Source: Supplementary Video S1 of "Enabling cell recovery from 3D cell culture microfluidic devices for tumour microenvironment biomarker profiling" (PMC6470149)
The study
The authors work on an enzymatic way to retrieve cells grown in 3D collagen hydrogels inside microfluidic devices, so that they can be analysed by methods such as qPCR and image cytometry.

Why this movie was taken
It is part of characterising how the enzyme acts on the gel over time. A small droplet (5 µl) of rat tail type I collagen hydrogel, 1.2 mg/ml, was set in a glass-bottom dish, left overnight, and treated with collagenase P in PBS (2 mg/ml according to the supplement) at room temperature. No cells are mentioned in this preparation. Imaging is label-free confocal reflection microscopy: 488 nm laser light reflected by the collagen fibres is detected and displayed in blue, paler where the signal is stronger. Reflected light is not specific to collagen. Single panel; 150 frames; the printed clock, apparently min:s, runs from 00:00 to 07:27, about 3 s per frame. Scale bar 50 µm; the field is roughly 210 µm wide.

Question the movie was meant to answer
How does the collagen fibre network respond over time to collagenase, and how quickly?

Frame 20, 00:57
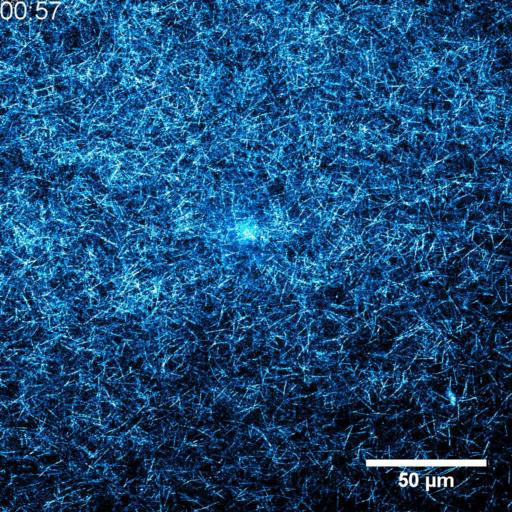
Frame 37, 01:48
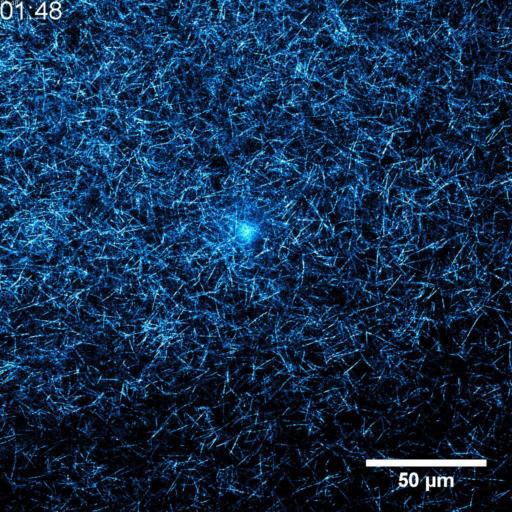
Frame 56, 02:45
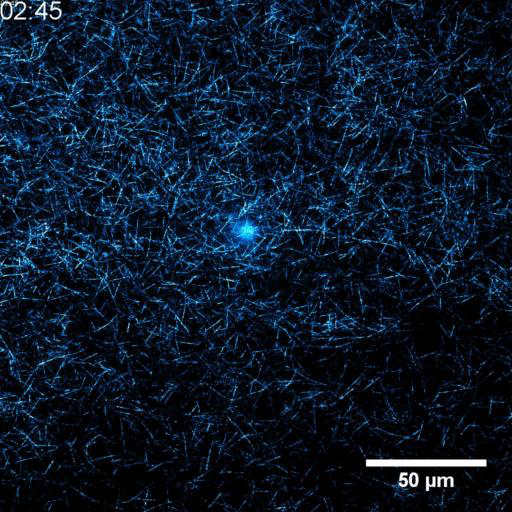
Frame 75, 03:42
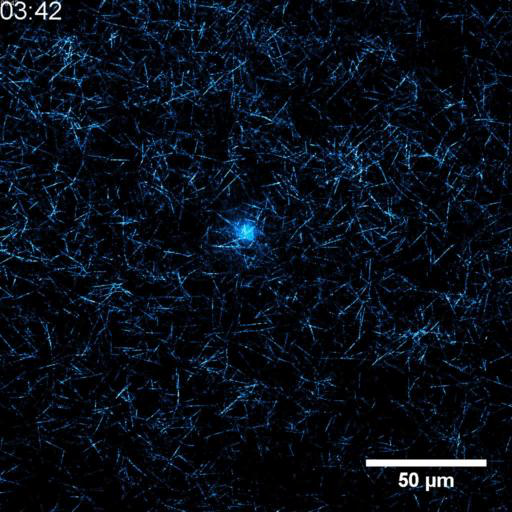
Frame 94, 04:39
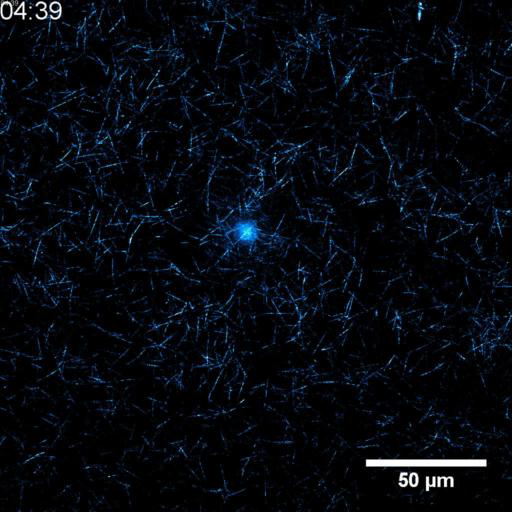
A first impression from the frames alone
After a short lag, total collagen signal falls with a nearly constant half-time of about 70–75 s. The displayed-brightness milestones in the summary are flat to about 20 s, half by 01:50, a quarter by 03:05, a tenth by 04:40 and 2% at 07:27. These work out to about 75, 72 and 72 s per halving after the first half. Near single-exponential decay over more than four halvings is not what a mesh of equal cylinders eroding from the surface should give, since those would vanish at a finite time. Independent random loss of strands, a broad range of fibril diameters, or enzyme binding in proportion to remaining collagen could each give it. Regions lose signal at different rates at different times, so the smooth total may be a coincidental average, and vertical movement and display scaling may contribute.

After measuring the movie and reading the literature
Collagen gel fades roughly exponentially under enzyme
In one gel, brightness falls along a lagged, roughly exponential curve, as the authors already report, but the 70-75 s half-time depends on how signal is counted, and mid-movie the fibres in view are replaced too fast for the curve to show how single fibrils dissolve.

What cannot be tested comes first: this is one gel, one plane and a display-scaled movie, with no enzyme-free reflection control and no second collagen movie. Neither the cause of fibre turnover nor any fibril-level mechanism can be established.

A collagen gel in collagenase loses its reflected signal over seven minutes. The first reader proposed a lag followed by a constant 70-75 s half-time, arguing against equal fibrils eroding from the surface. The overall curve is there. Displayed mean brightness reaches half at 110 s, a quarter at 180 s, an eighth at 247 s and 1.6% at 444 s, and a lagged exponential with a 73 s half-time fits much better than synchronous equal cylinders. In tiles taken separately it beats those cylinders in 16 of 16 and is the best of five models in 12 of 16, with half-times of 60-76 s. This counts for the first reader, and against my earlier suspicion that the total was only an average of unlike regions. Only 6 of 16 tiles lie within 70-75 s.

The constancy is looser than claimed. Successive halvings take 70, 67, 94, 57 and 46 s, with two plateaus and a late acceleration. Squared brightness halves progressively more slowly, from 38 to 62 s; bright-fibre area halves in 20-40 s. With a non-linear colour table and clipped black level, none of these is collagen mass.

Nor are the same fibres followed throughout. For starts between frames 61 and 111, 31-41 of 43 tiles decorrelate to chance within 24 s while about four fifths of the signal remains; simulated in-place loss does not do this. The effect is weak early (0-9 of 43 tiles at frames 11-31) and late (6-7 of 43 from frame 131), so it qualifies the middle of the curve, not all of it. I infer passage of loosening gel through focus; wobble or rotation of loose fibres is an untested alternative.

Mechanism is undecided. Published theory gives exact first-order loss from surface erosion of exponentially distributed sizes (PMC11895425), so an exponential would not exclude erosion.

The source paper already states an exponential decay of fibre density, plots it in Fig. 2b and fits its linear part in Table S1. Its 0.5 mg/ml curve looks near-linear, against any general exponential rule. Fig. 2a shows another gel at 8 mg/ml, and Fig. 3 uneven regional loss in a device. What remains as new is a number from a reported curve and a caution: in a dissolving gel, single-plane fibre area may not track a fixed set of fibres.

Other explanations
(1) True first-order loss (enzyme in proportion to remaining collagen, or random strand failure): about 0.15. For: 12 of 16 tiles best fitted by lagged exponential, 16 of 16 over equal cylinders. Against: plateaus, late speed-up, dependence on measure, changing fibres, near-linear 0.5 mg/ml curve.
(2) Broad, near-exponential fibril sizes with surface erosion: about 0.1. For: it gives exact first order in theory (PMC11895425). Against: no size was measured; untested.
(3) Equal cylinders eroding in synchrony: under 0.05 on displayed mean brightness (worse in 16 of 16 tiles). Not excluded if starts are staggered within a tile, or if brightness is not proportional to fibril volume.
(4) Imaging drift or gain change without digestion: under 0.05. Against: dose-dependent curves in Fig. 2b. The test needed, an untreated reflection gel, is not published in what I saw.

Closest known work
Nearest: PMC6470149 (opened), the same experiment and same 'exponential decay' claim. Left over: a numerical half-time on displayed brightness, tile fits, and the mid-movie turnover caveat; these are re-measurements, not a new phenomenon.
PMC11895425 (opened, passages): theory, mainly for cellulose; equal cylinders vanish at finite time, an exponential size distribution gives first order. Covers the first reader's mechanistic argument; no collagen imaging.
PMC2925882 (opened, passages): label-free DIC of reconstituted collagen networks digested by MMP-8, edge intensity over time; hours rather than minutes, tests strain. Cites Tzafriri 2002 (not opened, not found).
PMC7709630 (opened, passages): collagen hydrogels in Clostridium collagenase; the search for 'exponential' found no such imaging decay.
PMC4931465 (not opened, abstract only): ColG moving along fibrils by fast AFM.

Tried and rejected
Brightness transforms, thresholds and background offsets: no single half-time survives all. Seven decay models on the total, five on each of 16 tiles. The idea that the exponential is only a coincidental average of unlike regions: not supported by a check at this scale. First turnover test used one null pair and unequal search ranges; repeated with five null pairs and equal ranges, which narrowed the claim to mid-movie. 32-px tiles: not discriminating. Fixed central reflection as exposure reference: core falls 195 to 135 but overlaps fibres early, so unusable; a gain or laser change is not independently excluded. Separating depth motion from wobble: not possible from one plane. Fig. 2b read by eye only (image absent from sandbox). Search for Tzafriri 2002 failed.

